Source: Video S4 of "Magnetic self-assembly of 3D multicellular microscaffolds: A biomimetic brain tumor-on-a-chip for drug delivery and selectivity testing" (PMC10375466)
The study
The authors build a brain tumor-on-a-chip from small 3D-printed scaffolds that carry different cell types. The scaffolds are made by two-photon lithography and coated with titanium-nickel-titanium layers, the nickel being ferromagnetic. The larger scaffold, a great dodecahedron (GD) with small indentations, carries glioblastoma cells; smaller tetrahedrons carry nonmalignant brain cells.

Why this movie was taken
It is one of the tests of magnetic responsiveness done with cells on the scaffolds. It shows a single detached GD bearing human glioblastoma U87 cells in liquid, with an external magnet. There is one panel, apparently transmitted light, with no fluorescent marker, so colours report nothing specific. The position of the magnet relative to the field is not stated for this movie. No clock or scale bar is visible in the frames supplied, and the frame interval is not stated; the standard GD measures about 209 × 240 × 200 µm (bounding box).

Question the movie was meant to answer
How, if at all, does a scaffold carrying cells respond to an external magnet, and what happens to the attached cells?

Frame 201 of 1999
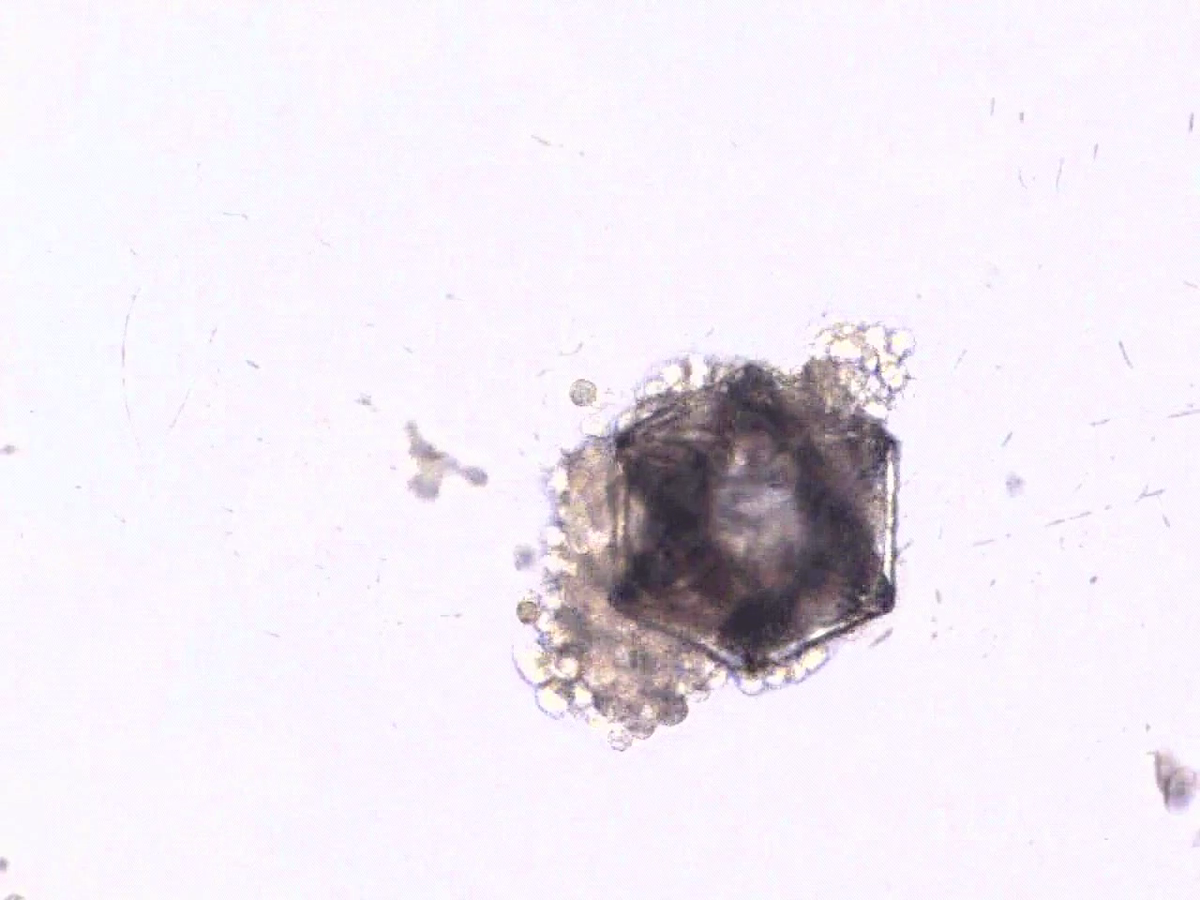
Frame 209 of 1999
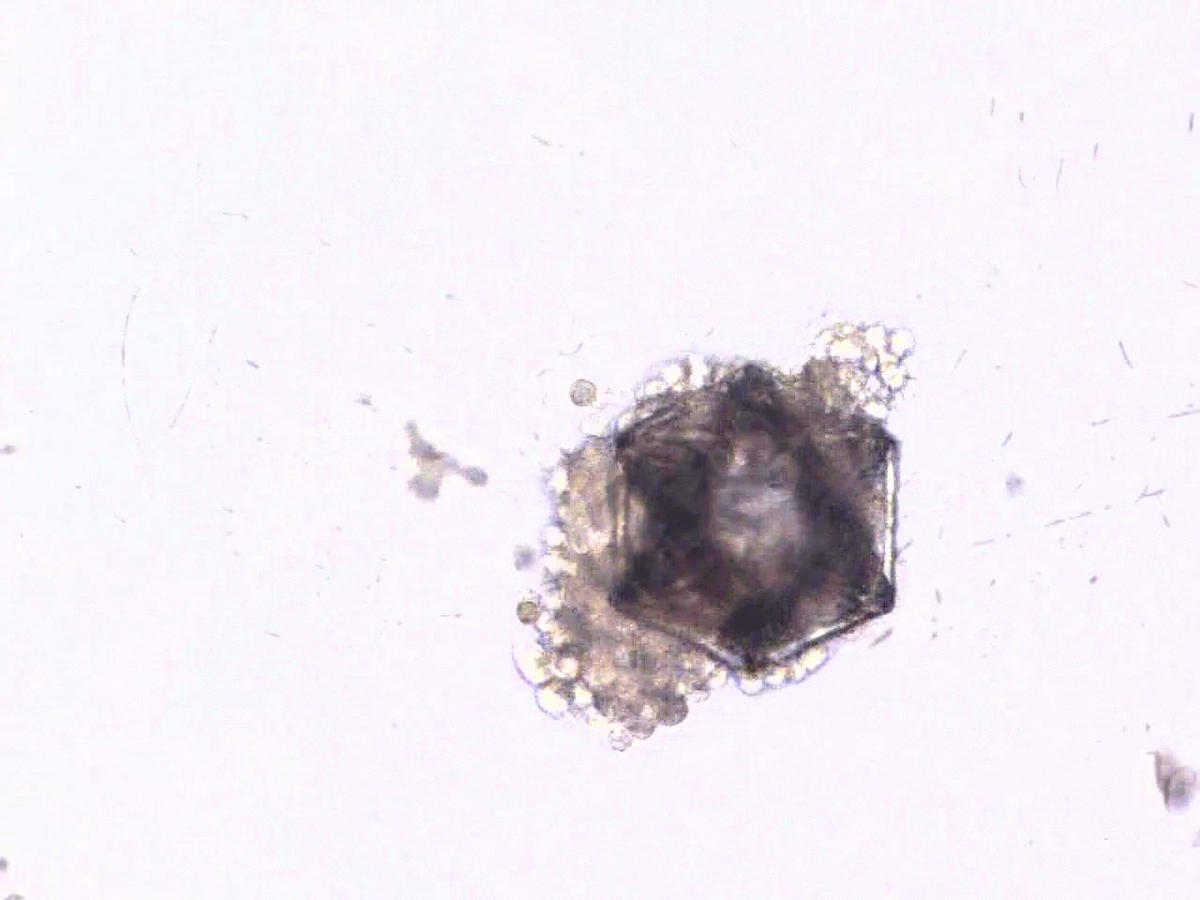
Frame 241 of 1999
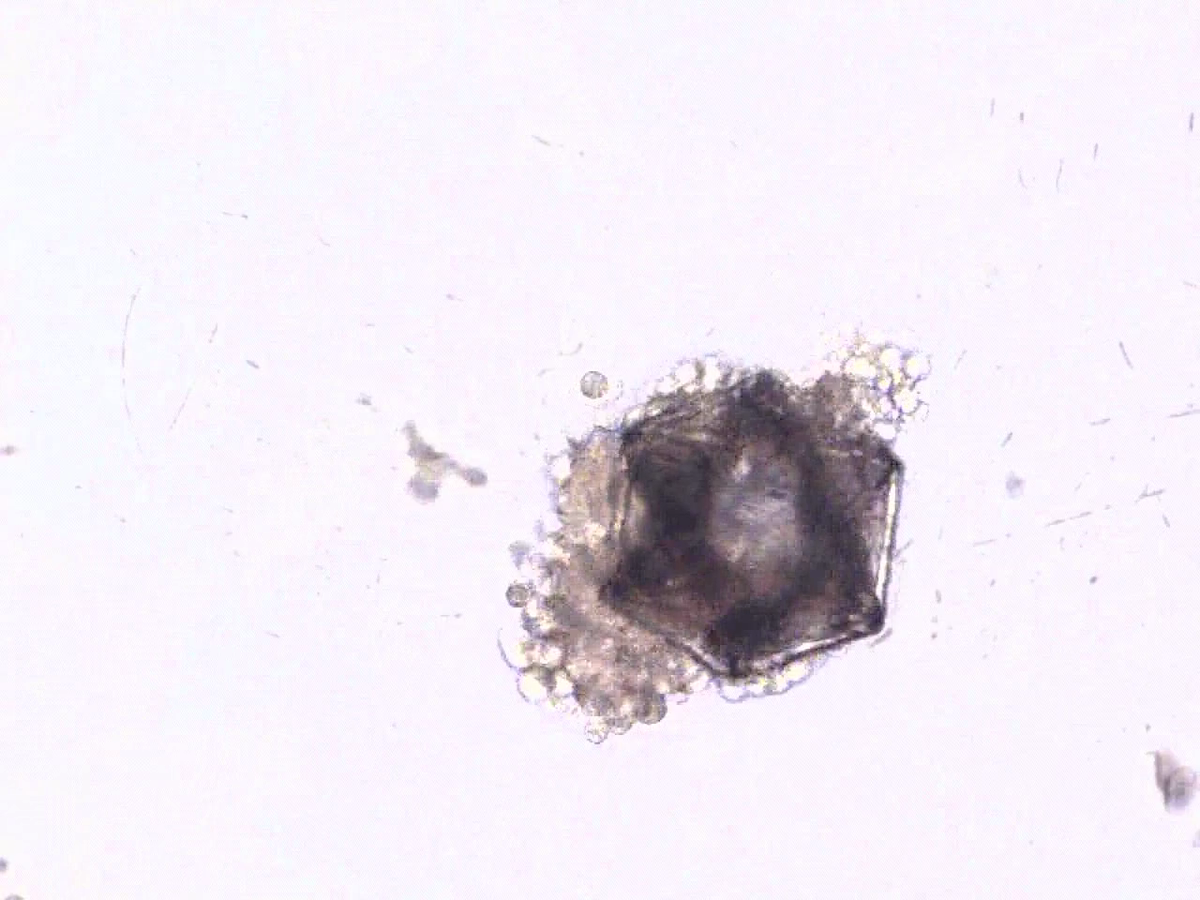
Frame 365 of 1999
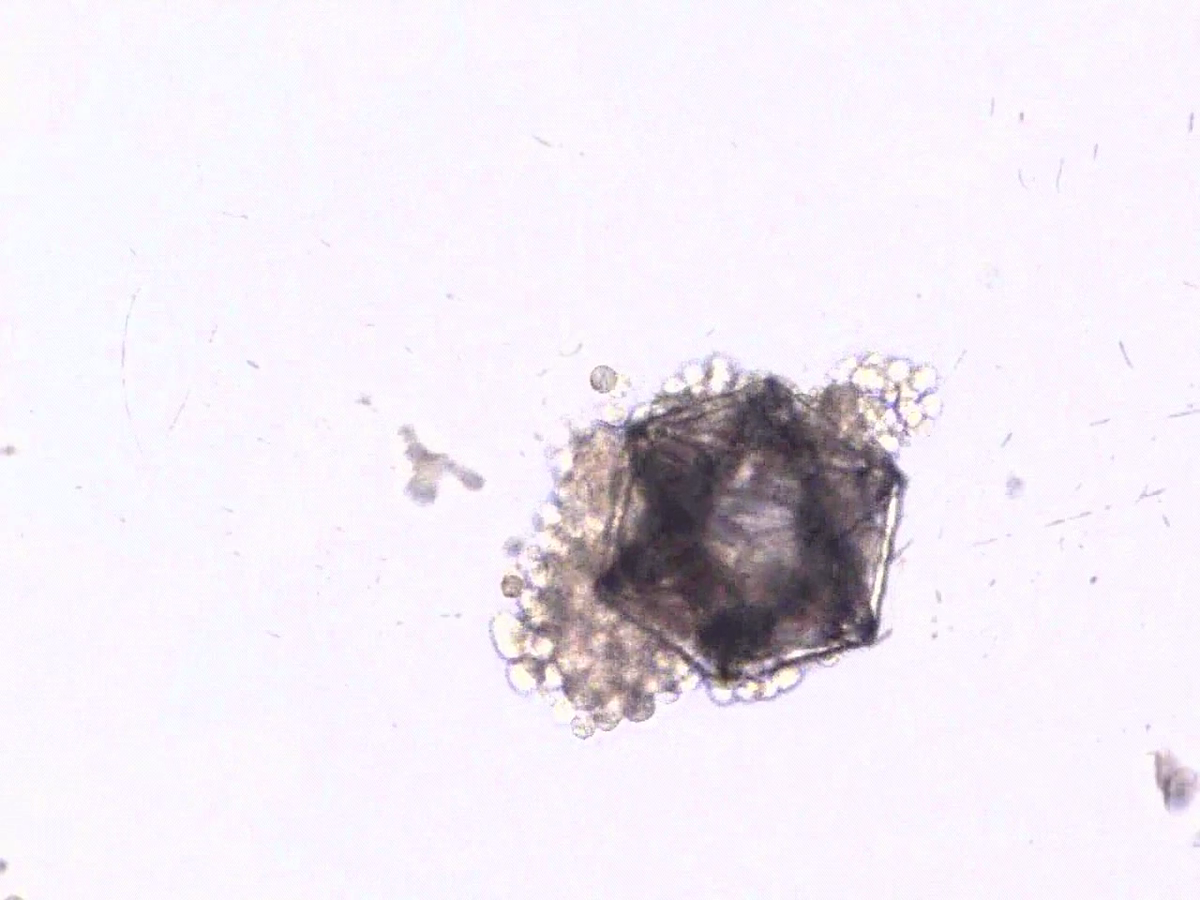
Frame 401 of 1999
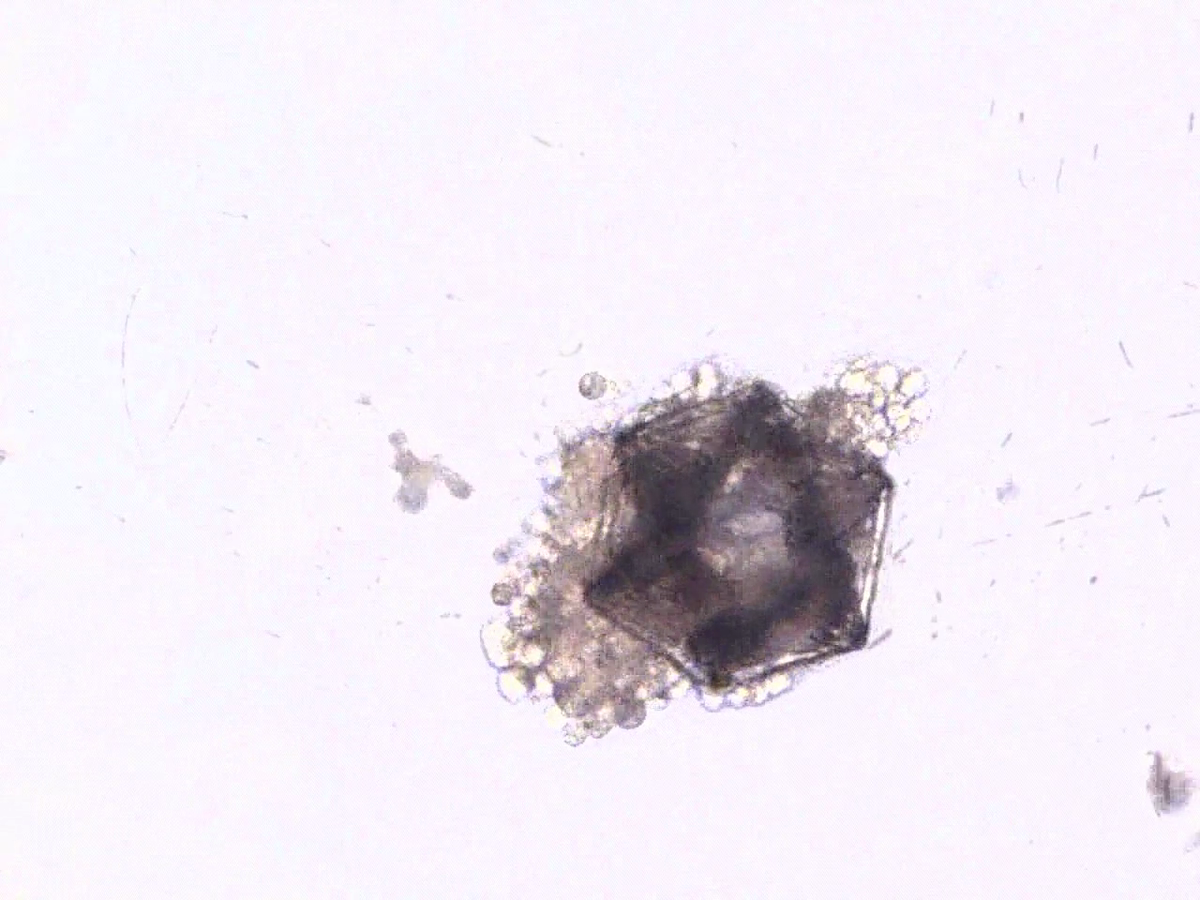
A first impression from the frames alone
The scaffold shuttles between two preferred headings, one of them close to where it started. Seen in frames: adding up the measured swings, the clockwise endpoints fall at roughly 12-16° from the start. The last four counterclockwise endpoints include one partial return and then three within about 2° of the starting heading. Established: at this scale a viscous body has no memory, so removing the torque should leave it where it is. Inference: either the magnet went back to nearly the same second position each time, or the magnet only twisted one way and something elastic (U87 cells or matrix bridging scaffold and floor) sprang it back. The notes consider only the moved magnet. An elastic return would mean the cells act on the scaffold's motion and are not only cargo.

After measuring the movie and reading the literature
Cell-bearing magnetic scaffold swings back and forth
One magnetised scaffold covered in brain-tumour cells swings back and forth by 6 to 18 degrees about an off-centre point, and the turning-back is more easily explained by a repositioned magnet than by cells acting as a spring, though the movie alone cannot decide.

What decides between magnet and cells is missing: no magnet log, no abrupt field removal and no matched cell-free scaffold. The motion is seen; its cause is untested.

In this one scaffold the swing is real. Registration to the first image gives five clockwise stops at 13-16.5° and four counterclockwise stops at 6.3, 1.9, 0.8 and -1.5°. Camera-fixed scratches stay within a pixel. The file holds 50 distinct images, each repeated for 40 frames.

The first reader's numbers hold: 3 of 4 returns end within 2° of the start. 'Two preferred headings' overstates them. A single rest heading fits the returns badly (rms 1.47°); separate ones at 6.4, 2.0, 0.9 and -2.1° fit well (rms 0.15°, 12 steps). Dish rotation is not the reason, since distant floor debris stays put after one early shift.

I favour a repositioned magnet, at about 0.7. Returns end at different headings, 1 of 4 passes the original heading, 1 of 5 clockwise swings advances in two stages, and floor debris jumped about 10 px as the first return began, perhaps from handling. A tether slipping under the clockwise pull should let its rest heading creep clockwise; it moved the other way at 3 of 3 successive returns.

Against me, once under way all four returns relax by the same factor per image, which a fixed spring would also give, and clockwise and counterclockwise rates overlap. An elastic or ambient-field return with an incompletely withdrawn magnet could produce 3 of the 4 end headings. The ambient-field route was overlooked by the first reader: a magnetised body still feels torque after the magnet leaves (inference).

In 7 of 9 swings the scaffold turns about the same point, about 60 µm from its centre, suggesting a localised floor contact; a strut or a cell would do, and the frame hides it. Six attached cell patches move with the frame within measurement noise, so visible cells behave as cargo. One loose cell and the left debris move partly with the swings.

One cell-bearing scaffold in Video S5 moved 310 px without measurable turning; eight cell-free scaffolds in S2 and S3 showed no repeated swings. None is a matched control.

The source paper already shows the behaviour: Fig. 3d pictures this scaffold at 0, 2 and 4 s with opposite arrows, 'in response to the external magnet'. Only the measured drift of headings and the pivot are added here. I rate it an ordinary magnet test, of low interest.

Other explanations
(1) Elastic return by U87 cells or matrix bridging scaffold and floor, about 0.12. For: stable pivot in 7 of 9 swings, shared relaxation factor of the four returns, return near the start in 3 of 4. Against: a fixed rest heading fails; a tether slipping under the CW pull should let the rest heading creep CW, but it moves CCW at 3 of 3 successive returns; no strain above noise in six attached patches (cells beneath the frame are hidden); Methods describe U87 culture in non-adherent wells for the size-tuning and assembly tests, but the dish used for S4 is not stated. Not excluded with variable magnet withdrawal. (2) One-way magnet plus return to an ambient (Earth's or stray) field, about 0.12. The first reader's premise that the torque ends when the magnet leaves ignores that the body stays magnetised; my order-of-magnitude estimate makes such alignment in about a second possible (inference). Shared relaxation factor fits; differing end headings count against unless withdrawal is partial or the moment changes. (3) Camera or registration artefact, <0.02. (4) Flow pushing the scaffold, <0.05: lower-right debris does not swing. Against my view: the left debris does move 1-4 px with swings and turned about 12° CW in all, mainly during CCW returns, probably dragged by the scaffold's own flow or a thread (untested).

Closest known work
Nearest: PMC10375466 (source, opened): same scaffold and same back-and-forth swing in Fig. 3d. Left as new: only the measured headings, their downward drift and the off-centre pivot, n = 1. PMC6190093 (opened, passages): two-photon magnetic microrotors on a shaft turned by a stirrer's permanent magnets; same magnet-following about a mechanical pivot; continuous rotation, no cells. PMC1524958 (opened, passages): magnetic particles in macrophages twisted by a weak field with partial (27%) elastic recoil; the elastic idea, but 1.3 µm particles inside cells. PMC8707319 and PMC10758856 (keyword passages only): cell-carrying magnetic microstructures; no return swing found there.

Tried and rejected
CW versus CCW relaxation rates as an elastic-versus-magnetic test: too few points, overlapping. My first claim that returns differ in rate: withdrawn except for onset. Scratches as dish reference: rejected, camera-fixed and similar in S2/S3. Right-hand speck also proved camera-fixed. Background rotation trace in a check including its jump near frame 1850: tracker artefact, image static there. First lower-right debris track saturated; redone. First S5 registration lost the object; redone. Searches on field-removal realignment and recoil gave only loose parallels.

